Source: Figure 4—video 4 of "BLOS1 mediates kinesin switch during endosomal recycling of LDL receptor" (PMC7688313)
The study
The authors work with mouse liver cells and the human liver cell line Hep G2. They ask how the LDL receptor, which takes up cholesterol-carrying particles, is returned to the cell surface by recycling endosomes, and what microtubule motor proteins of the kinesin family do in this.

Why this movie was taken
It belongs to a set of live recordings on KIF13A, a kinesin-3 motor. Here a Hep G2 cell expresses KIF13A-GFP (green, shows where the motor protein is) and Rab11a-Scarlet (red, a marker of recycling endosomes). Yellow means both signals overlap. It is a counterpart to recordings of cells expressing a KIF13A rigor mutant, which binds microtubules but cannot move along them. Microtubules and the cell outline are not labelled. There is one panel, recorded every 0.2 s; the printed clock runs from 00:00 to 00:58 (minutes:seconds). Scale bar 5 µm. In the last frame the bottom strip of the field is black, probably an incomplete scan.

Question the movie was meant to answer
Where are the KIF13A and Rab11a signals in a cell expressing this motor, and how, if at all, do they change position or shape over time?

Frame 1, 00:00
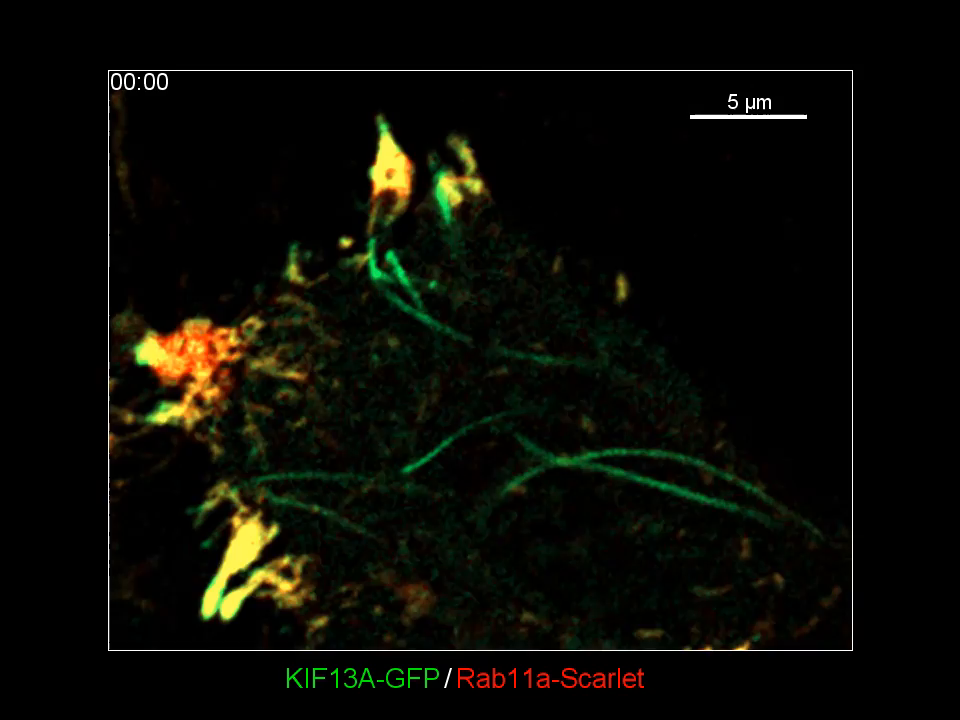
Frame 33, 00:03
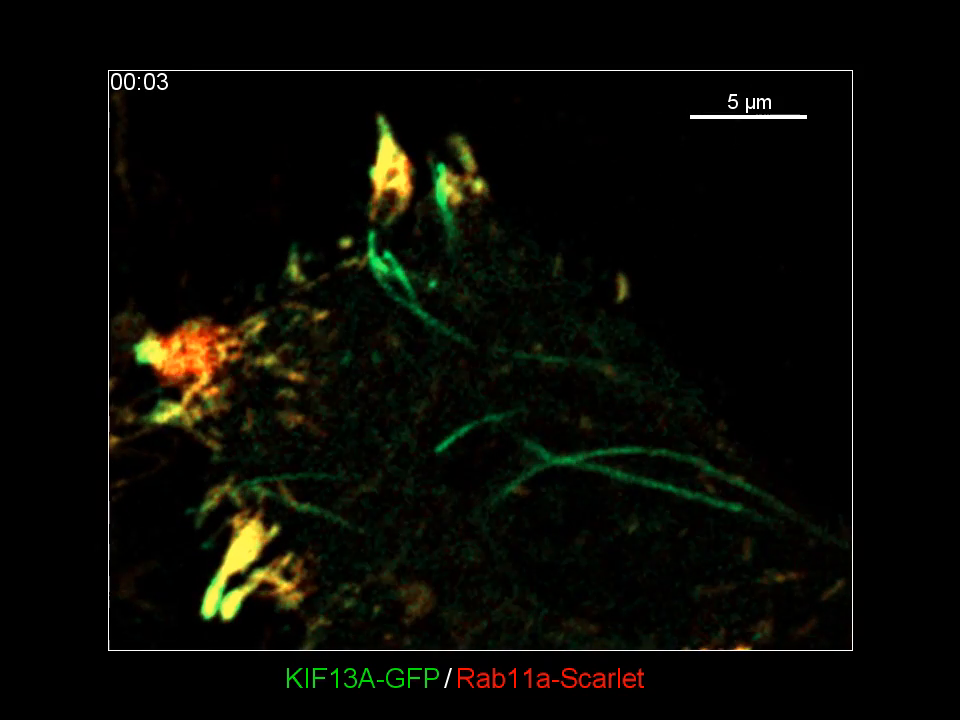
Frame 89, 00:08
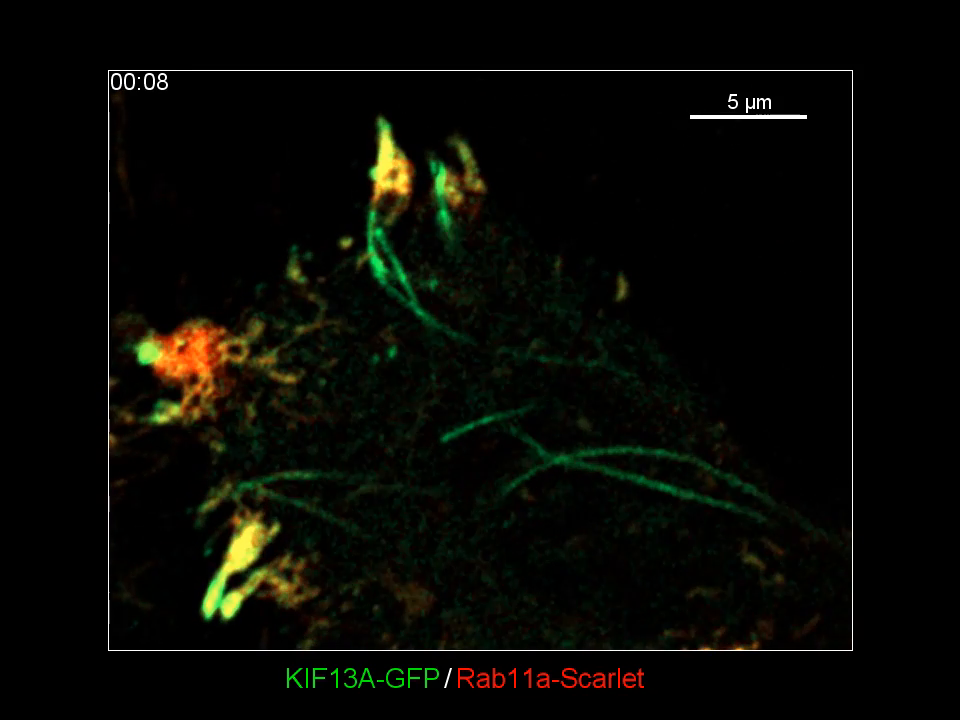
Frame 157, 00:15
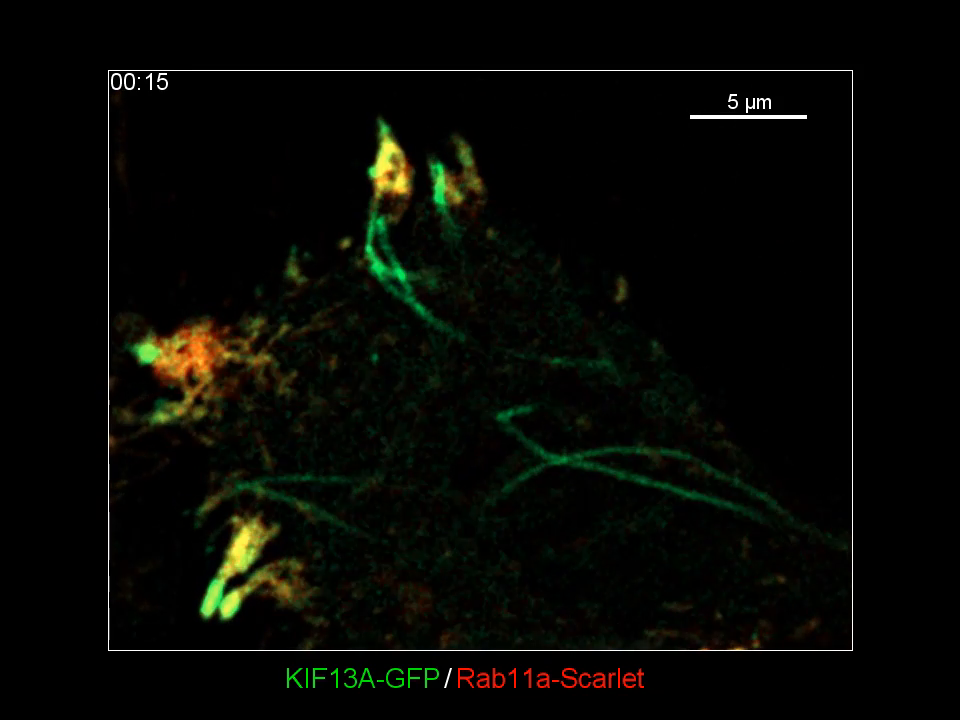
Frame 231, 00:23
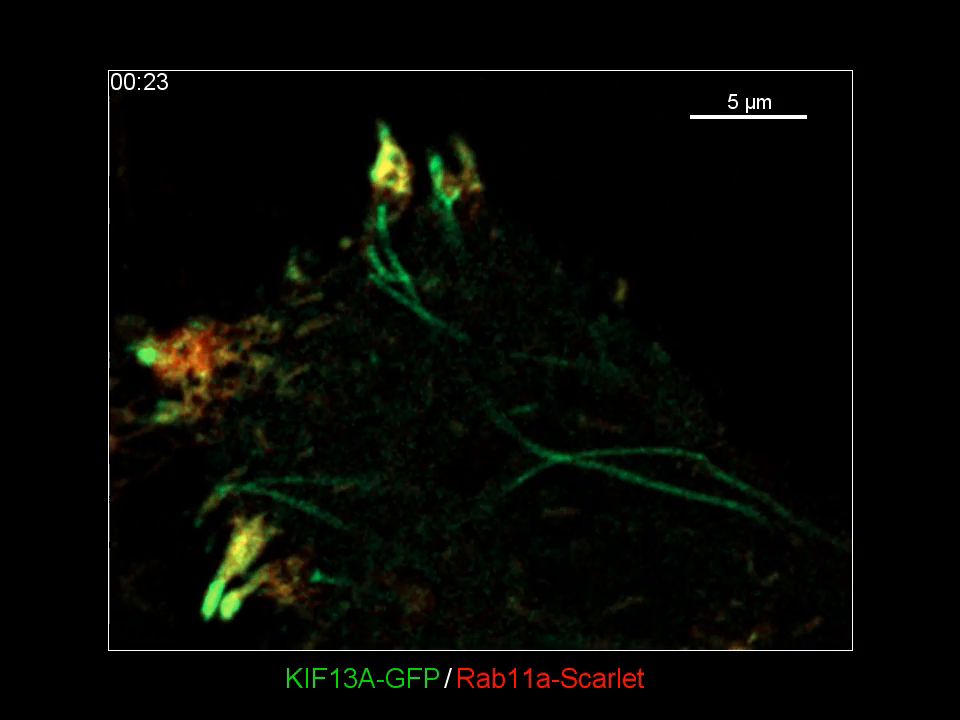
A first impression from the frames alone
A KIF13A filament end withdraws fast, brightens as it shortens, re-extends while dimming, then shortens again. Seen: the inner end pulls back by about 1.5 to 2.4 µm in bursts, the first at up to about 2 µm/s by the earlier notes, while the far end does not advance. KIF13A gathers at the end during withdrawal and spreads out again during partial re-extension. Established: microtubules in cells usually shorten more slowly than 2 µm/s, and a shrinking polymer should shed its coat rather than store it reversibly. Inference: this may be an elastic, Rab11a-poor membrane tubule carrying KIF13A that recoils when its tip loses grip. That would make KIF13A the motor of a second tubular compartment with little Rab11a. Bending out of the focal plane could imitate part of it.

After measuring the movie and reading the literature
A motor-coated tubule shortens and brightens
In one liver cell, one thin filament coated with the motor protein KIF13A snapped back by about 2.7 micrometres in under two seconds and at first kept nearly all its motor signal, as expected if a stretched membrane tubule relaxes rather than a polymer breaking down.

First, what could not be tested: tubulin, membrane and depth were not recorded, so the cause is inference. The count is one filament in one cell, with one weak companion elsewhere.

The event itself is real. A KIF13A-lined filament with a free inner end holds still for two seconds, snaps back about 2.7 um at up to about 2.4 um/s, creeps out by 0.8 um, then shortens by another 2.8 um at 0.3-0.8 um/s. Its far edge does not advance. There is no drift; true sampling is 0.2 s.

Does the motor signal go with the lost length? Up to about 10 s, hardly: with every width, background and bleaching reference tried, 81-107% of the total remains at 57-59% of the length. By 12 s 63-86% remains at 46% of the length, and later the signal falls away. Without bleaching correction the total is lower (76-91% at 4-5 s), so the result leans on that correction.

The first reader's 'gathers at the end' is better stated as brightening of the whole remaining piece. Dimming on re-extension is slight.

The most likely account is a membrane tubule relaxing after losing grip, with its motors still on it (about 60%). A shrinking microtubule should lose coat from the start. Sliding or dynein pulling is unsettled for the first event: a pure shift won with one choice of windows and lost with another. Simple compression did not fit either shortening best. The first event also brightened more than conservation requires, so focus probably contributed.

In Fig 6-video 3, one control tubule brightened near its base as its tip withdrew, but pixels were saturated, the base was out of view and the visible total fell. The rigor movie looked static in four frames, unmeasured.

The paper calls these structures KIF13A tubules, shows tips going back and forth, and counts retractions, including a minority in controls. Supplements to Figs 4 and 6 are fixed cells or microtubule controls. I found no intensity or fine time analysis there.

Rab11 is low on this filament (display ratio 0.04 against about 1 in peripheral clusters), but KIF13A tubules with Rab10 or Rab22A are known (PMC9081326). A new compartment is not supported.

What is left as new is small: one fast recoil in which motor signal is nearly kept at first. A membrane dye, tubulin and a fast z-stack on many tubules would decide it.

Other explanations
1) Lengthwise sliding, or active pulling back by dynein, without passive recoil (about 20%). A plain 2.6 um shift was the best model of the first event with one choice of windows but lost to cut-with-gain in 6 of 6 resamples with other windows and more gain. It fails in the second event (error about 2.4e4 against 3.5e3-5.3e3).
2) Bending or movement through the focal plane (about 15%). The first event straightens the filament and its dim part brightens more than conservation needs; conservation could then be partly coincidence. Late signal loss may also be exit from focus. Against: sharp end, no common change in neighbours, near-conservation again in the start of the second event.
3) Microtubule depolymerisation with a KIF13A coat (under 5%). A cut without gain fits worse in the first and second events, and total should fall with length from the start. After 12 s the loss does follow length, so the late phase alone does not exclude it.
4) Repeated frames, drift or display artefact (under 2%).
For Rab11 poverty: display scaling, red bleaching or low expression could give the same picture.

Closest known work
Nearest opened: PMC7688313 (source): same tubules, tip extension and retraction shown and counted; what is left is the speed at 0.2 s and the motor signal against length. PMC9081326 (KIF13A review, passages opened): KIF13A tubules colocalise with Rab10 and Rab22A, Rab11A with a cohort, so Rab11-poor tubules are expected; no recoil or motor-conservation data in those passages. PMC4071412 (motors in endosome dynamics, passages opened): motor tug-of-war, intermittent elongation before reversal, tension on tubules; no motor signal on a recoiling tubule. PMC6013701 (passages opened): mitochondria retract in retrograde runs; different organelle. Seen in search lists only: PMC6280653, PMC4557341, PMC7090928. Ten searches or fewer were run, so absence in print is not established.

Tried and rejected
Plain loss of the distal part without brightening: rejected for both early shortenings. Pure sliding: rejected for the second event, unsettled for the first. Proportional compression from a fixed anchor: not best for either shortening. 'KIF13A gathers at the end': replaced by brightening of the whole remaining piece. My earlier figure of 12% loss by 12 s: widened to 14-37% after trying other widths, backgrounds and references. Contamination by the neighbouring filament as the source of conservation: the narrow width and the inner side limit lower the total but leave 0.81 or more up to 10.4 s; after 12 s results diverge and were not relied on. The two sides of the filament give the same course. First tip tracker failed once the filament merged with its neighbour. A second tubular compartment: not needed.

